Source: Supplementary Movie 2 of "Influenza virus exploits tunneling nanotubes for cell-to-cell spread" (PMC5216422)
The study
The authors culture lung epithelial cells, mainly the human line A549, and image the long, thin membrane bridges between cells called tunneling nanotubes (TNTs). They then test whether influenza virus material can pass between cells by this route.

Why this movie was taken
It is part of the basic description of TNTs in A549 cells; no infection or drug is mentioned for it. Live cells were kept in a microscope chamber with temperature and CO2 control and imaged every 30 min for 7 h. Each frame is a Z-stack compressed into one image; 15 frames, made to play at 2 frames per second. There is one panel with a single red channel. The dye is not stated for this movie; elsewhere in the paper the red membrane dye on live A549 cells is DiD, so it is probably DiD. Scale bar 10 µm. No clock is printed. Supplementary Movie 4 has the same interval and duration, so the identification rests on the file number and caption.

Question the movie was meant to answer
Do thin connections between cells change over several hours, and if so, how and when?

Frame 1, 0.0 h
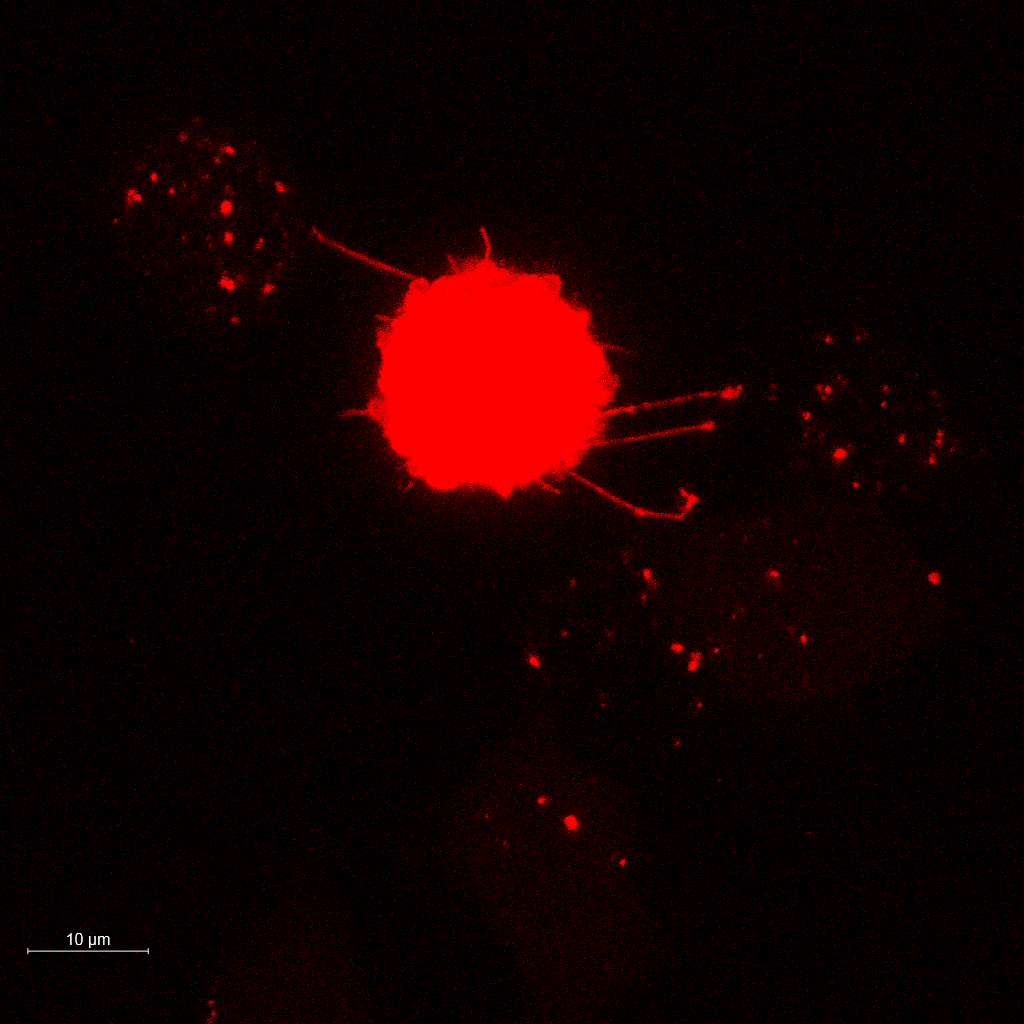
A549 cells are lung epithelial cells that can link to one another through tunneling nanotubes, thin tubes of plasma membrane usually supported by F-actin. In other work, these form either when a filopodium-like protrusion reaches a neighbour or when touching cells move apart and draw out a tether. Open-ended tubes can carry vesicles and other cytoplasmic cargo. This movie asks how long such links last and how they change in uninfected cells.

At the start, one heavily labelled, rounded cell, about 19 µm across with a ruffled surface, sends out several membrane processes roughly 9 to 12 µm long. One points to the neighbour on one side. Two nearly parallel processes point to the neighbour on the opposite side and end in small swellings, and a fourth bends and forks at its tip near another cell. Shorter spikes end freely, as filopodia would.

The neighbours carry mainly scattered puncta, probably endosomes holding internalised dye, which may have come from the medium, shed membrane or the bright cell. The paper's two-label version of this same field outlines several neighbours: the first process and one of the pair meet their targets' edges, while the other of the pair stops about 3 µm short. Contact is therefore likely for two, but a projection cannot show an open channel. Rounding could reflect recent attachment, mitosis or stress, so some processes may be retraction fibres.

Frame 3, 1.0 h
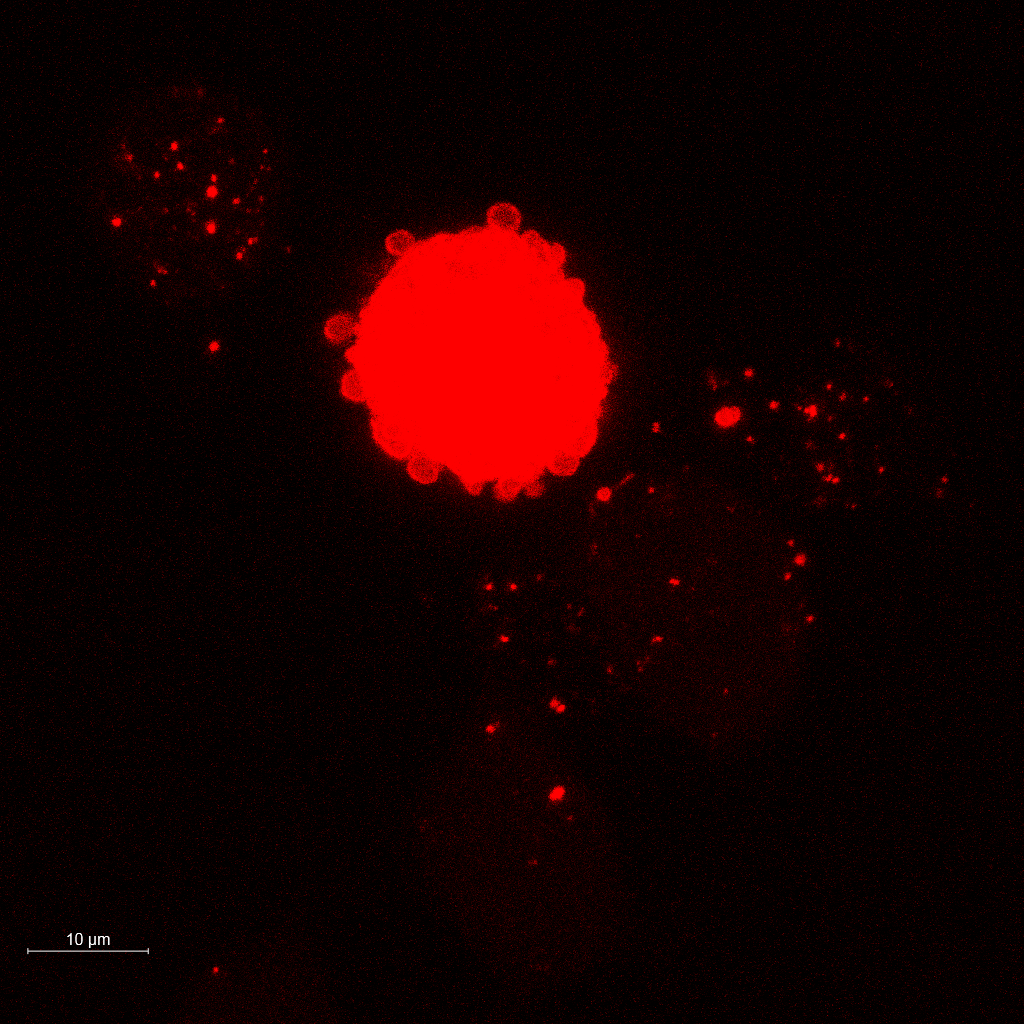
The bright cell has lost all its long processes within an hour, so these links or near-links are short-lived, and its surface has switched from spikes to blebs. By 0.5 h the process toward the first neighbour was gone, and the parallel pair had shrunk to stubs about 2 to 3 µm long. Two labelled bodies remained where the pair's swollen tips had been, and the paper's two-label version of this field places both against that neighbour's edge, so the pair probably broke with its tips stuck to the neighbour. The bent process had shortened and straightened, as if under tension. By 1.0 h it too had detached, leaving a bulb with a short tail beside its neighbour, and the pair's remnants lay together. Uptake of these remnants is not shown.

The cell has also widened to about 22 µm and bears rounded blebs 2 to 3 µm across. Blebs form where cytoplasmic pressure lifts membrane off the actin cortex, so cortical contraction or weakening probably accompanied the loss. Stress or early cell death, including light damage, is plausible; mitotic blebbing remains possible.

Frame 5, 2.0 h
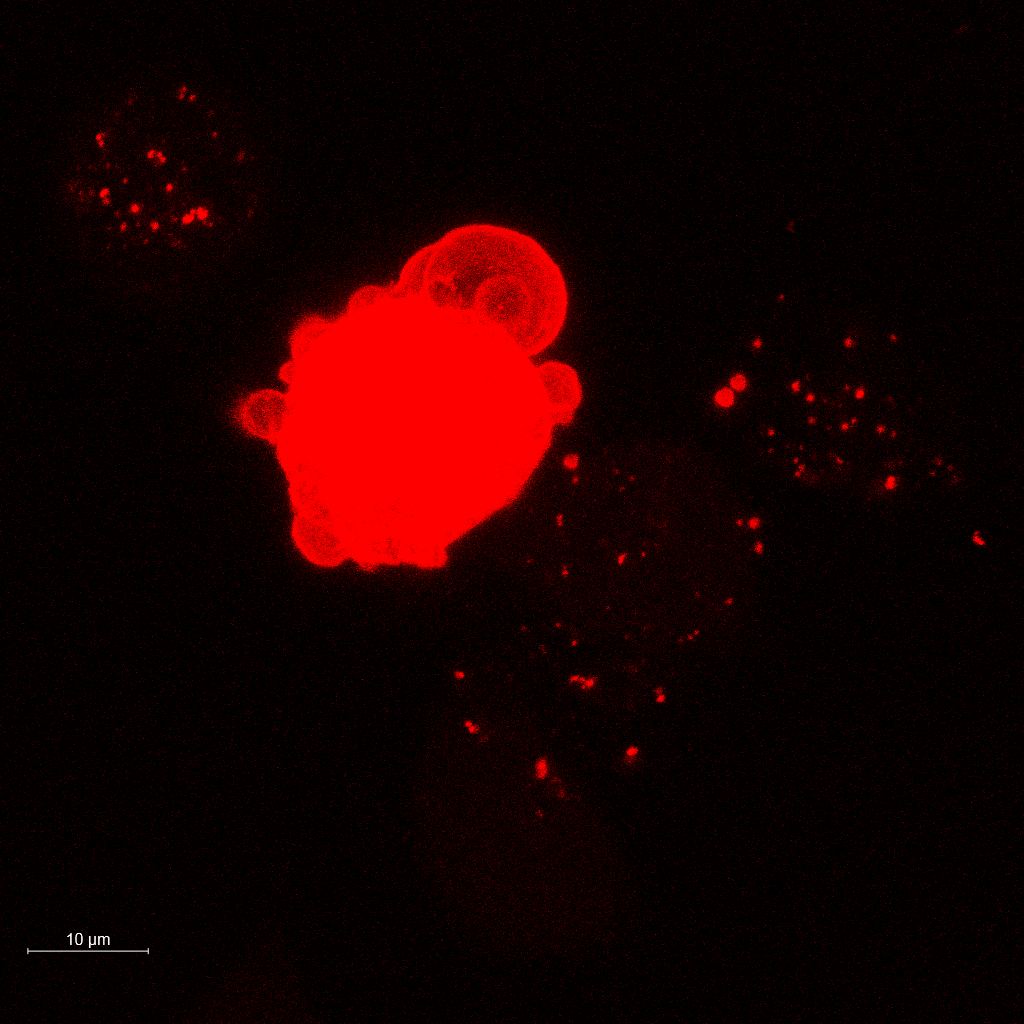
The bright cell is losing control of its surface, as expected if membrane is separating from a failing actin cortex. At 1.5 h its blebs were still about 2 to 3 µm wide but at different sites, consistent with turnover. By 2.0 h one side carries a thin-walled bleb about 12 µm across, with other blebs near 4 µm. Membrane outlines their dimmer interiors; the ring inside the largest may be an overlapping bleb. Healthy blebs usually stay small and are pulled back within minutes by new actin and myosin (PMC4632591), so injury or early death now looks likelier than mitosis, though no death marker is present.

The cell body shifted about 6 µm between 1.5 and 2.0 h, and its straight edge toward the nearest neighbour suggests they now press together. No new tube appears. The detached bulb lost its tail but stays beside that neighbour, and the other remnants separated into two round bodies near theirs, probably as membrane resealed into vesicles.

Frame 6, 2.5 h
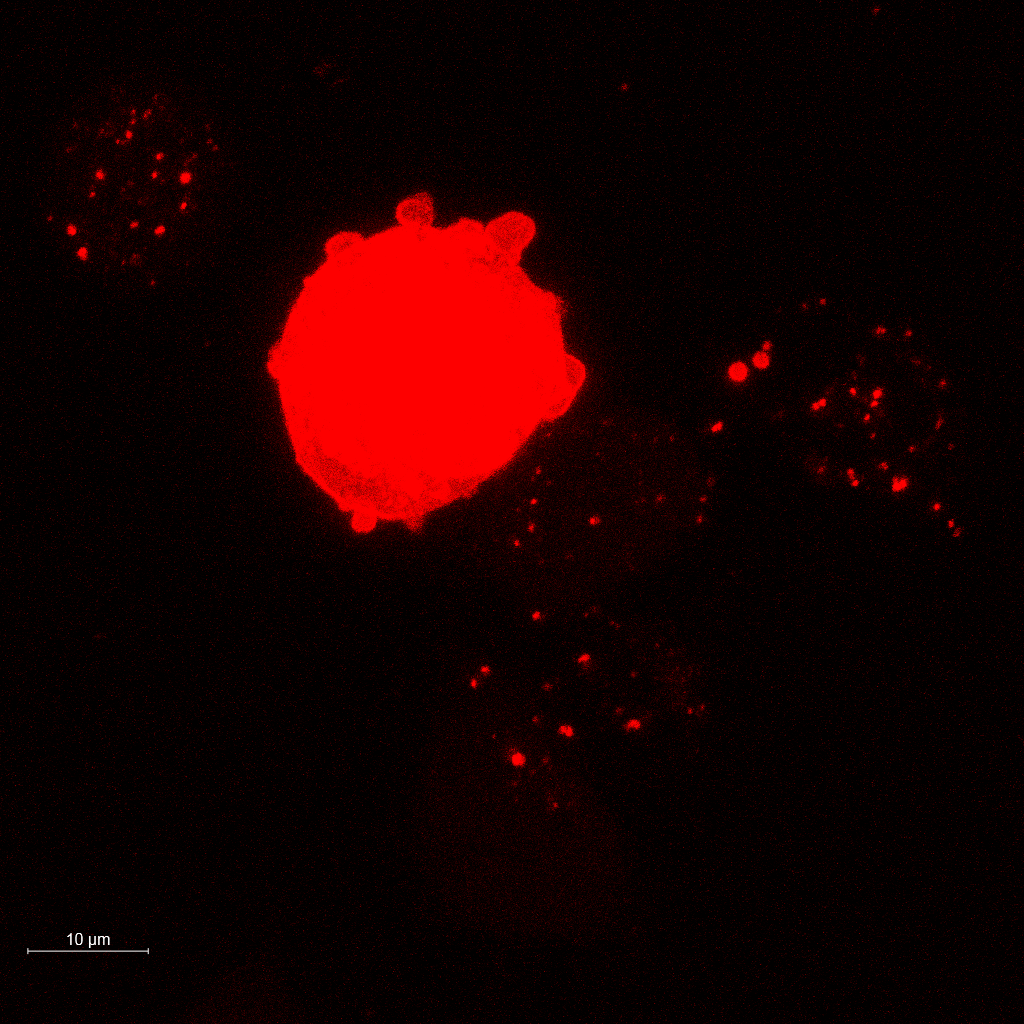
The bright cell has regained control of much of its surface: the bleb about 12 µm across is gone, and the membrane now fits more closely around a rounder body about 24 µm wide, with a few blebs of roughly 2 to 4 µm. Control is not complete, because a shallow, dimmer bulge about 13 µm long and 4 µm deep still lines the flank opposite the lost bleb. The large bleb was probably pulled back as actin and myosin rebuilt a cortex beneath it, though shedding or collapse between frames is possible; no large free vesicle remains nearby. This weakens my earlier leaning toward death: reversible stress or mitotic blebbing fits as well, and the larger outline could mean swelling or flattening.

The cell moved about 5 µm but stays flattened against its nearest neighbour, and it has built no new tube. The two round remnants of the lost pair shifted about 2 µm yet remain beside the other neighbour, consistent with attachment there. The bulb near the closest neighbour can no longer be identified; uptake, rupture, drift or rejoining the bright cell could explain that.

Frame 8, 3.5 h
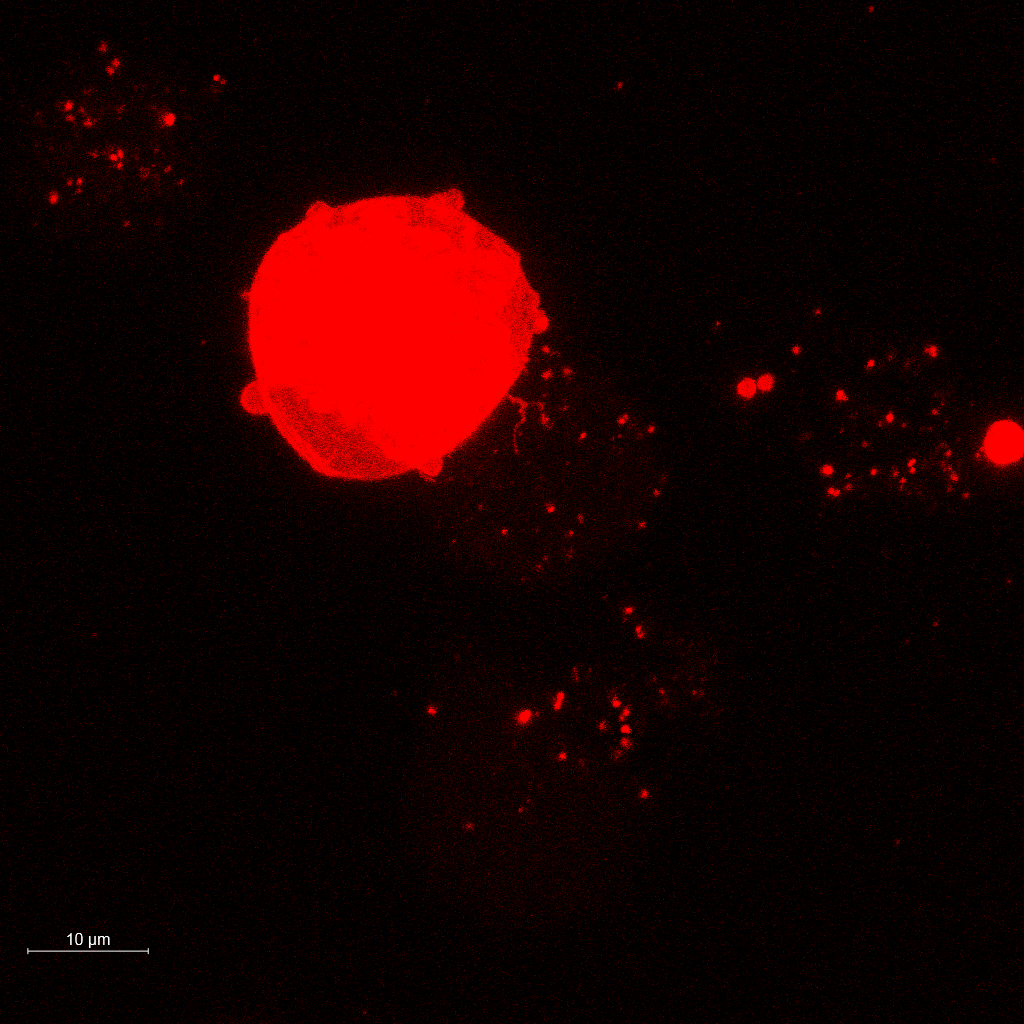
The bright cell holds a steady size but is still blebbing, and it is again making thin membrane extensions, this time at its contact with the nearest neighbour. By 3.5 h a winding, branched thread reaches about 5 µm from the flattened contact edge over or into that neighbour, where only faint specks were visible at 3.0 h. Since the bright cell shifted about 2 µm, roughly away from this neighbour, the thread may be a tether or retraction fibre drawn from the contact; filopodial growth is also possible. Its crooked path suggests little tension, unlike a taut TNT, and no open channel is shown. Puncta nearby could be transferred membrane or the neighbour's own endosomes moving.

The cell stays about 24 µm wide. Small blebs of 2 to 4 µm change sites, and a shallow organelle-poor bulge about 14 by 4 µm switches from one flank at 3.0 h to the opposite flank at 3.5 h. Such turnover suggests local cortex failure and repair and argues against rapid death.

The two remnants stay paired beside the other neighbour, now touching. A larger labelled body, about 4 µm wide, has appeared at that neighbour's far side, probably shed membrane or part of another cell.

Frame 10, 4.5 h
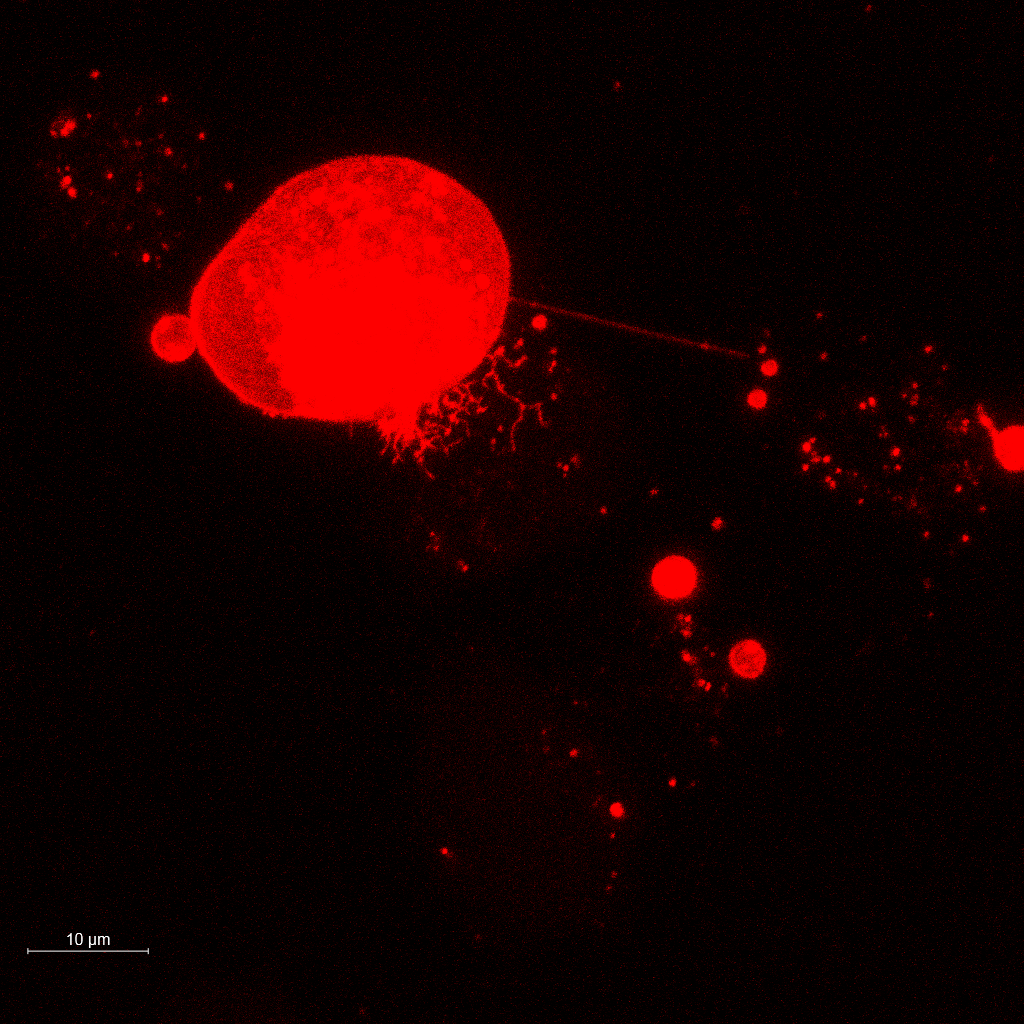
The bright cell is now linked to the neighbour of the lost pair by a new straight process, most like a taut TNT. It was absent at 3.5 h, spanned about 17 µm at 4.0 h and about 20 µm at 4.5 h, and in the paper's two-label version of this field it meets that neighbour's edge, beside the old remnants. The cells were already about 14 µm apart and the gap widened by only 4 µm, so withdrawal alone cannot explain it. No strand even one-twentieth as bright crossed the gap before, so rapid protrusion is likelier than survival of the lost pair. Fusion and transport remain unproven.

At the nearest neighbour, the bright cell leaves behind a dense branched network as it recedes. The first thread's forked tip stayed in place while the cell edge withdrew and the neighbour slid about 3 µm, so it is probably a retraction fibre anchored to the substrate rather than a filopodium or a tether between the cells.

The cortex is still yielding. An organelle-poor bulge about 13 by 8 µm stood near the contact at 4.0 h; by 4.5 h another, on the opposite flank, presses against the first neighbour, with a rounded body about 4 µm wide at their junction. Two new round bodies of unknown origin sit at another neighbour's edge.

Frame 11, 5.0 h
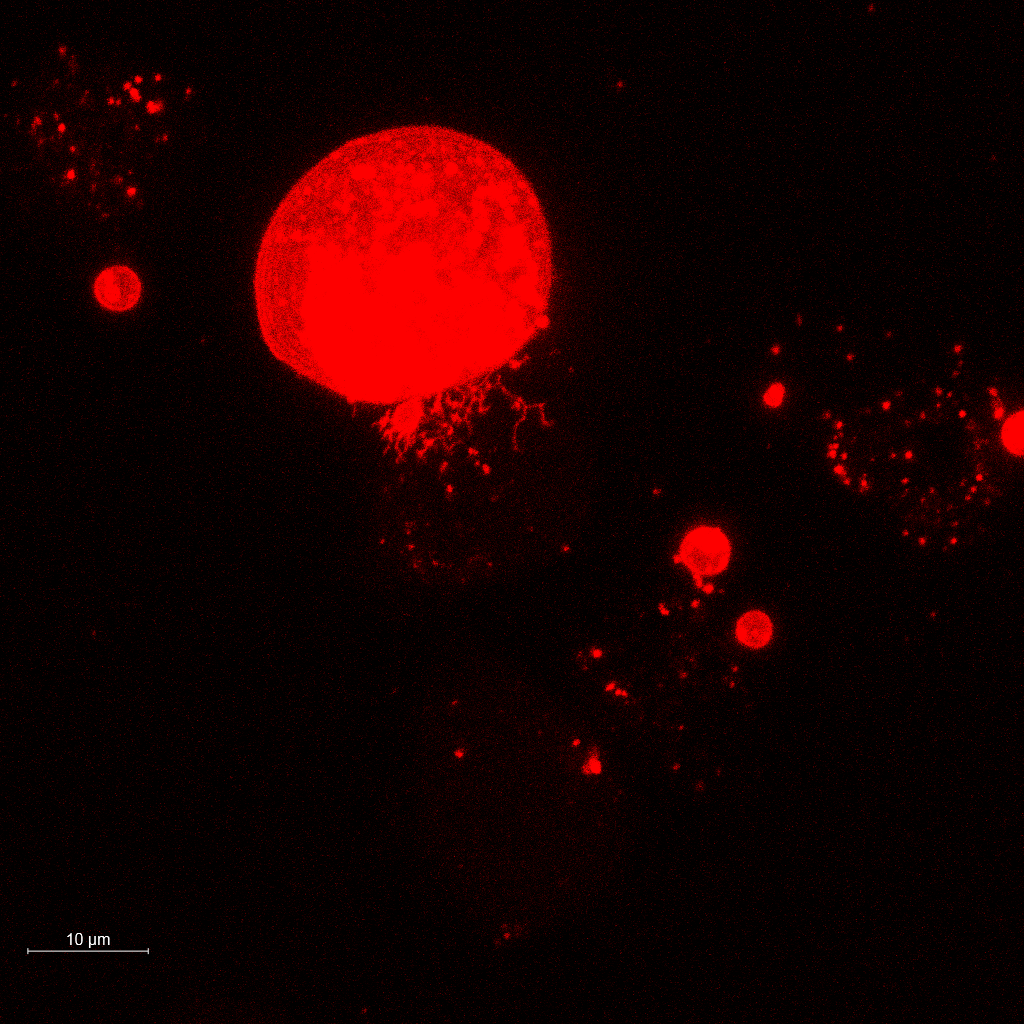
The bright cell has lost its long link within one interval: the straight process, about 20 µm long at 4.5 h, is gone, so it was visible for at least 0.5 h and less than 1.5 h. Overstretching is not an obvious cause, because the gap between the two cells narrowed from about 18 to 15 µm. Loss of anchorage, breakage or actin-driven retraction could each explain it, and light damage is possible because the paper reports tubes breaking under strong laser exposure; slackening could also have made the tube too thin to detect. The two old remnants overlap beside the neighbour, as they did at 1.0 h, so they are probably clumped.

The bright cell has pulled away from the first neighbour, reopening a gap of about 6 µm, and its broad organelle-poor bulge persists. The rounded body about 4 µm wide that lay at their junction is now about 9 µm from the bright cell and against the neighbour. It probably pinched off as a bleb and stuck there, although it may already have been a vesicle touching both cells. The other round bodies could have arisen similarly.

At the nearest neighbour, the branched network stays fixed while the cell edge slides past and exposes its root and the neighbour slides a further 3 µm, supporting retraction fibres anchored to the substrate.

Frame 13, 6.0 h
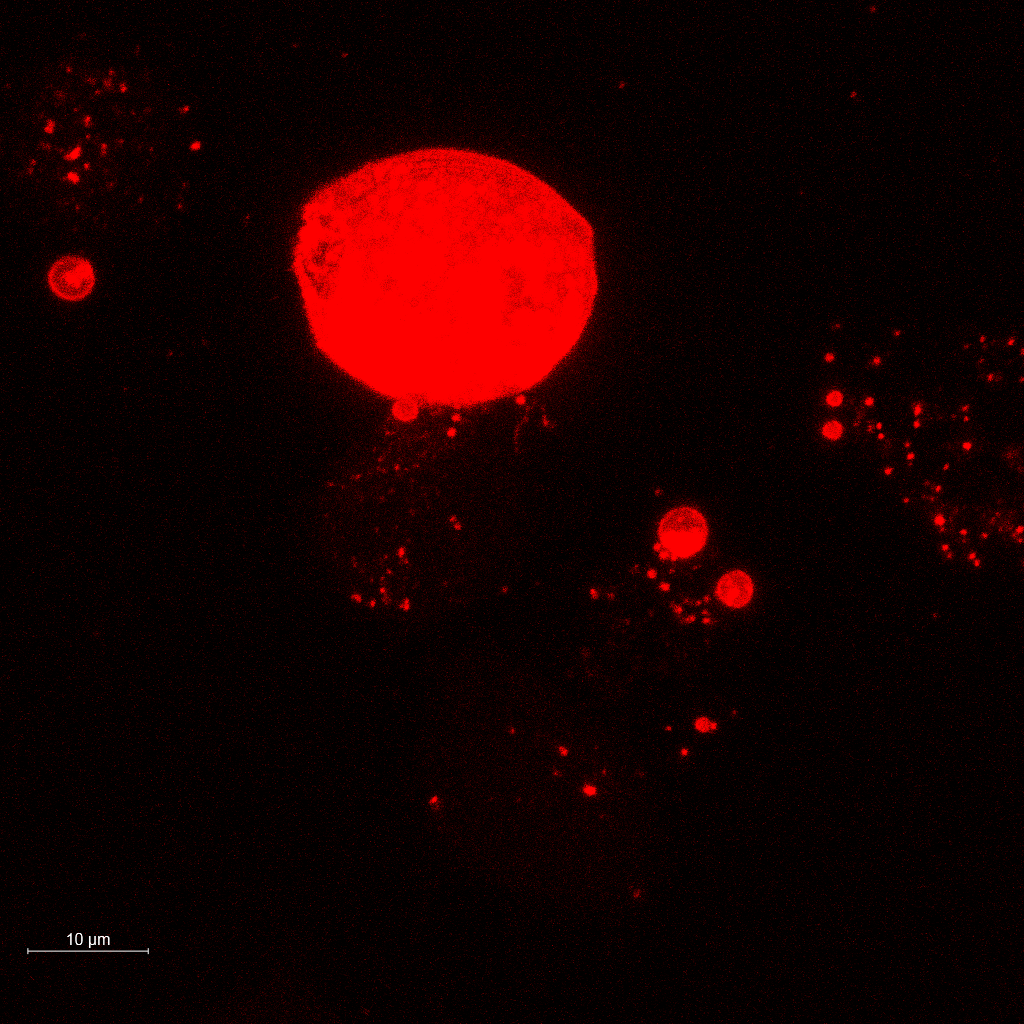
The anchored membrane between the bright cell and its nearest neighbour is thinning, and no new long link forms. The dense network weakens by 5.5 h; by 6.0 h its signal has fallen by about half, partly through softer focus, leaving mainly a rounded body about 2 µm wide at its former root, a few beads and one forked strand. The strand and beads have held their places while the cell shifted about 3 µm and the neighbour slid beneath them, further supporting retraction fibres on the substrate. Beading may reflect thin tubes pinching into vesicles; the rounded body could be one. The neighbour's puncta could include captured fragments, but uptake is not shown.

The bright cell was smooth and rounded at 5.5 h with a wide organelle-poor zone of about 200 µm². By 6.0 h that zone has shrunk to about 60 µm² and the cell is oval and angular, roughly 25 by 21 µm, with no large blebs. The cortex has probably pulled the bulge back in, and the corners may mark adhesions or tension.

The other neighbour moves away, and the remnants travel about 5 µm with it, favouring attachment to or uptake by that cell over substrate anchorage. They are two separate bodies again.

